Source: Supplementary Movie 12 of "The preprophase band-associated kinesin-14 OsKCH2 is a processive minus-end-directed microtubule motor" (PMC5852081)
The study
The authors purify recombinant versions of two rice (Oryza sativa) kinesin-14 motors, OsKCH1 and OsKCH2, and use TIRF microscopy to test how they move on microtubules and what the predicted coiled-coil after the motor domain (CC2) contributes. No cells are filmed here; this is an in vitro assay with purified proteins.

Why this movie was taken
It tests a chimera, GFP-OsKCH1/KCH2, made from GFP-OsKCH1(292-744) by replacing its CC2 with that of OsKCH2. Many motors are anchored to the coverslip through anti-His antibody, microtubules are added on top, and the buffer contains 1 mM ATP. Only the microtubules are shown: TMR-labelled, taxol-stabilised, red, and polarity-marked, so that the brightly labelled end is the plus end and the dimmer remainder extends to the minus end. Single panel, one frame every 5 s for 5 min, clock in min:sec printed in the frames. Scale bar 5 µm.

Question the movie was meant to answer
Do microtubules on a surface coated with the chimeric motor change position, and if so, how are their marked ends oriented relative to any movement?

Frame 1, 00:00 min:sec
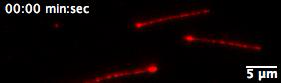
The system is a layer of purified chimeric kinesin-14 motors, OsKCH1 carrying OsKCH2's CC2, held on glass by anti-His antibody with TMR-labelled microtubules lying on top. Only the microtubules are visible, so the motors have to be judged by what they do to them. Full-length KCH proteins also carry an actin-binding calponin-homology domain, which this truncation should lack. Kinesin motor domains bind the microtubule, hydrolyse ATP and step along its polar lattice. When the motors are anchored, the filament moves instead: minus-end-directed motors, the usual kinesin-14 behaviour, should drive microtubules with the plus end leading, and plus-end-directed motors with the minus end leading. The experiment therefore asks whether the CC2 swap leaves force production and direction intact. Because many motors share each filament, it cannot by itself show whether a single motor is processive.

At time zero, three microtubules lie in focus along the surface, two of them about 12 µm long and the third running out of view. Each has one bright plus end. Two plus ends point roughly the same way and the third points the opposite way, a useful control because drift or flow would carry all three together, whereas motors should follow each filament's polarity. ATP is present, but one frame cannot show movement.

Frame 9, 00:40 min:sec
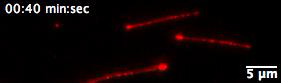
The anchored chimeric motors are generating force and walking toward microtubule minus ends, which pushes each filament forward with its plus end leading. All three plus ends advance about 1.7 µm in 40 s, roughly 40 nm/s, at a fairly even pace with no obvious stall. The two similarly oriented microtubules go one way and the oppositely oriented one goes the other, while a small immobile speck stays put, so drift or flow cannot explain the motion. In the two fully visible filaments the minus end moves as far as the plus end and length is unchanged. This is sliding of the whole polymer, not growth or treadmilling, as expected for taxol-stabilised microtubules.

After the CC2 swap the motor therefore still produces force and keeps the usual kinesin-14 polarity. The fuel is presumably the added ATP, and whether the swap changed the speed cannot be read without the parent motor. The near-identical speeds and smooth travel along each filament's own axis suggest that many motors share each microtubule, probably cycling out of step so that some always hold it.

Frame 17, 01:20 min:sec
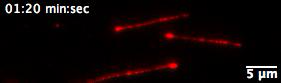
The chimeric motors keep walking toward minus ends at an unchanged rate: all three microtubules slide another 1.6 µm or so in 40 s, again about 40 nm/s and plus end leading, with no clear pause or reversal. ATP at 1 mM is usually near saturating for kinesins, so the speed is probably set by the motor's own cycle rather than by fuel.

Brighter patches along the dim lattice travel with the plus ends. This extends the case for whole-polymer sliding to the third microtubule, whose minus end is out of view. Its plus end has now passed that of an oppositely oriented neighbour a few micrometres away, and neither changed course, so each filament is driven independently by the motors beneath it.

The trailing lattice roughly follows the path laid down by the leading tip, including the third filament's gentle curve. That suggests motors bind along the length and restrain sideways movement, though motor density cannot be read from these frames.

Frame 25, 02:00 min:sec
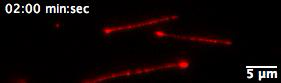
The chimeric motors keep driving all three microtubules plus end leading without tiring: each filament slides another 1.6–1.7 µm in 40 s, still about 40 nm/s, with no clear pause or reversal. After two minutes each has travelled about 5 µm, less than half the length of the two shorter ones. A motor first engaged near a leading tip could therefore still lie under the same filament. Hand-over to fresh motors ahead is likely, because the tips stay on the surface and keep moving smoothly, but distance alone does not yet prove it.

The leading tips veer slightly from the line of the filament behind them. The plus end of the oppositely oriented microtubule flattens its course, and one of the other two tilts toward its neighbour. In models of gliding, the free tip ahead of the last bound motor fluctuates thermally until the next motor catches it and fixes the path [PMC8866476], which probably explains these small turns.

Those two similarly oriented microtubules are on converging courses; if they meet, the encounter will test how firmly the motors hold them.

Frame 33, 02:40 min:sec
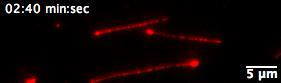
The chimeric motors hold the same pace and polarity: the three tracked microtubules each slide another 1.6–1.7 µm in 40 s, about 40 nm/s, plus end leading and with no clear pause. A fourth bright end, only a faint glow at 02:00, has been clearly in view since about 02:10. It lies some 10 µm behind the rear of the oppositely oriented filament and advances the same general way on a steeper heading. It is probably the leading plus end of another microtubule, though its dim lattice is still out of view. From about 02:25 the dim tip of a further microtubule also enters, ahead of that filament's plus end and travelling toward it. Functional motors therefore extend beyond the first three tracks.

The two converging microtubules have not met, but the gap between the trailing one's plus end and its neighbour's lattice has narrowed from about 2 to 1.5 µm. Because the motors drive both at nearly the same speed, that tip stays about 3 µm ahead of its neighbour's minus end. Contact, if the courses hold, would be with the rear of the lattice.

The flattened course set by the oppositely oriented tip is now followed by the lattice just behind it, consistent with motors near the front guiding the rest.

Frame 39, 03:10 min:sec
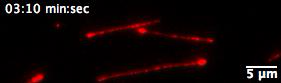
The anchored chimeric motors keep up minus-end-directed stepping without slowing: the three tracked microtubules each slide about 1.3–1.4 µm in 30 s, still about 40–45 nm/s, plus end leading. The third filament's minus end came clear of the edge at about 03:00 and advances along with its plus end, directly confirming whole-polymer sliding there too; its full length is about 17 µm. It keeps pace with the 12 µm filaments, so speed shows no clear dependence on length, as expected if each motor's cycle sets the rate and added drag is negligible.

The fourth bright end now shows as an elongated, brightly labelled segment about 2 µm long, advancing along its axis and supporting its identity as a plus-end segment. The dim-tipped newcomer glides further into view at about the same speed. With no bright segment resolved and most of it hidden, its polarity is uncertain, so it is no clear exception to plus-end-leading motion.

The converging pair has closed to about 1 µm without contact, neither visibly slowed.

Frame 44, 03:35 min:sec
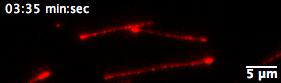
The chimeric motors keep stepping toward minus ends at the same pace, carrying each tracked microtubule another 1.1 µm or so in 25 s, about 45 nm/s. The converging pair has now closed to roughly 0.5 µm, near the resolution limit, so the trailing plus end's signal begins to blend with its neighbour's lattice and contact cannot be judged. Neither filament slows, but the trailing tip's approach is beginning to level off, from about 14° to 8°, which could be first contact or ordinary wandering of a free tip. Because both travel at the same speed, the tip still sits about 3 µm ahead of its neighbour's minus end, so any touch would involve little sliding between them.

The fourth microtubule now shows dimmer lattice behind its bright front, strengthening the plus-end-leading reading. The newcomer from the opposite side advances at a similar speed, but its leading 3 µm or so is uniformly dim. It may lack a marked plus end, perhaps through breakage or incomplete labelling; minus-end-leading motion would be a real exception but cannot be excluded until more of it appears.

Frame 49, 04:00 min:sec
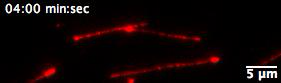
The chimeric motors bring the converging pair together, and the trailing plus end is being turned as it arrives. Its signal now merges with its neighbour's lattice, still about 3 µm ahead of the neighbour's minus end, and its heading has levelled from about 14° before the approach to about 2°. The neighbour holds its own line. Both slide about 1 µm in 25 s, roughly 40 nm/s. The turning tip's 36 nm/s is within the scatter between intervals, so contact brings no stall and any drag between the lattices must be small beside the motors' combined force. Their matched speeds also leave little relative sliding, and the resolution cannot distinguish touching from lying side by side.

The fourth microtubule confirms its polarity: about 2 µm of dimmer lattice now trails its bright segment as it advances. Near the third filament's rear, another bright end entered at about 03:45 and advances toward that lattice at a steep angle, probably a further plus end leading, although its lattice is hidden. Its different heading again argues against flow.

The dim-tipped newcomer also advances, but its polarity remains unresolved.

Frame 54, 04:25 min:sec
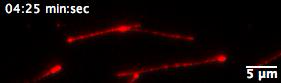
The chimeric motors keep walking toward minus ends, and each tracked microtubule slides about 1 µm in 25 s, still near 40 nm/s and plus end leading. The fifth microtubule now shows dim lattice trailing its bright tip, so it too travels plus end first, along a steeper heading than the others. Its tip reaches, within resolution, the third filament's lattice about 3 µm from that filament's minus end. Neither visibly slows, but whether the tip will cross, stop or turn is not yet shown.

In the merged pair, the trailing plus end remains about 3 µm ahead of its neighbour's minus end, so the lattices slide little past each other. The tip no longer advances toward the far side: its heading is now about level, and its signal lies along the neighbour's lattice. That favours guidance by the neighbour, probably by steric contact, although its earlier course would have carried it across by too little to resolve yet.

The dim newcomer's polarity remains unresolved, as its tip is now obscured by the scale bar.

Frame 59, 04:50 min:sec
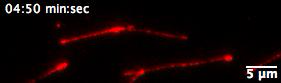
The chimeric motors keep driving the tracked microtubules about 1 µm plus end leading in 25 s, near 40 nm/s, but contact between filaments now seems to help set their paths. In the merged pair, the trailing plus end has turned to run down its neighbour's lattice instead of continuing on its earlier line, which should by now have carried it visibly across. That strengthens the case for steric guidance, with surface motors then pulling the bent tip along. The neighbour's minus end, previously splayed from the pair, is closing onto the trailing lattice. It is still following its own track, which leads into the junction of the two paths, so neither a swinging loose end nor cross-linking is needed to explain this.

The fifth microtubule's plus end has joined the third filament's lattice and advances with it, still about 3 µm ahead of that minus end. Its tip moves at a shallower angle than its body, having turned from about 50° to under 20°, so deflection is more likely than a crossing. The third filament stays on its own track. Neither stalls. The dim newcomer's polarity remains unresolved.

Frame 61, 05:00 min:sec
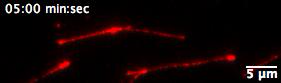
The anchored chimeric motors are still stepping toward minus ends at full pace as the record closes: the tracked microtubules slide about 0.4 µm in 10 s, a little over 40 nm/s, plus end leading. Over five minutes each has travelled 12–13 µm. The two shorter filaments have thereby moved their whole length off the ground they first covered, so the anchored motors now beneath them were not under them at the start. That shows hand-over from motor to motor, with no sign of exhaustion.

The fifth microtubule now bends more clearly near its front. Its bright plus-end segment lies along the third filament's lattice while the body behind remains steeper, and no tip emerges on the far side. This favours deflection and guidance over crossing, probably by steric contact while surface motors pull both filaments. The earlier merged pair stays together too.

The dim newcomer's trailing end has just come into view, only slightly brighter than its lattice and far below any marked plus end. Its leading end was dim as well, so it probably lacks a plus-end mark and its polarity cannot be read. The five microtubules with marked plus ends all lead with them, so replacing CC2 preserves minus-end-directed gliding; single-motor processivity is untested here.

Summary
Chimeric OsKCH1 motors carrying OsKCH2's CC2, anchored to glass with 1 mM ATP, slide the microtubules lying on them. Each motor is fixed, so stepping toward a microtubule's minus end pushes the filament forward plus end first. From 00:00 to 05:00 three microtubules each glide about 12–13 µm at roughly 40–45 nm/s, without clear pauses or reversals. Two go one way and the third, oppositely oriented, goes the other, while an immobile speck stays put; this excludes drift or flow. Plus and minus ends advance together at constant length, so whole polymers slide rather than grow. By the end the two shorter filaments have moved their full length, so the unseen motors must pass them along. A fourth microtubule is clearly in view from about 02:10 and a fifth from about 03:45, both plus end leading. Two converging filaments merge optically by 04:00, the trailing tip turning from about 03:35 until it runs along its neighbour. The fifth joins the third's lattice between 04:25 and 04:50 and bends as it does so. None of them visibly slows.

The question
Yes: microtubules on the chimera-coated surface change position continuously, and the brightly marked plus end leads in all five whose polarity can be read. The motor therefore walks toward minus ends. The movie answers this clearly. Comparing 00:00 with 02:00 and 05:00 shows it best, because oppositely oriented filaments move in opposite directions; 03:10 adds the third filament's visible minus end, and 04:25 the trailing dim lattice of the fourth and fifth. One dim-tipped newcomer, visible from about 02:25, shows no bright mark at either end and is not an exception. By itself the movie does not show whether single motors are processive, how CC2 alters speed or whether ATP is required. Companion movies of the paper help with the first two. The parent OsKCH1(292-744) also glides microtubules plus end first, but at about 75 nm/s in Supplementary Movie 6, so the swap goes with slower gliding. Single chimeric motors make runs lasting several seconds toward the minus end in Supplementary Movie 13, where the parent mostly shows brief binding in Supplementary Movie 7.

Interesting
First, plus ends meeting another lattice follow it instead of crossing, one arriving at a shallow angle and one at about 40° (03:35–05:00). This could be steric guidance or cross-linking by stray motors. I am moderately confident of guidance, but only two encounters occur and the resolution is limited. Two-colour microtubules, a range of meeting angles and GFP imaging at contacts would separate the two.

Second, speed is similar for filaments about 12 and 17 µm long. This could mean that the motor's cycle, rather than drag or motor number, sets the pace. The observation is firm for these filaments, the interpretation tentative. Varying motor density, filament length and ATP would test it.

Third, the chimera glides at little more than half the parent's speed while its single molecules stay on the microtubule longer. Longer attachment could make motors in a team hold one another back, or the swap could slow each motor's own cycle. The speed difference is clear but rests on one movie of each, and motor density may differ; I cannot choose. Gliding both motors over a matched range of densities, with single-molecule speeds measured alongside, would separate these.

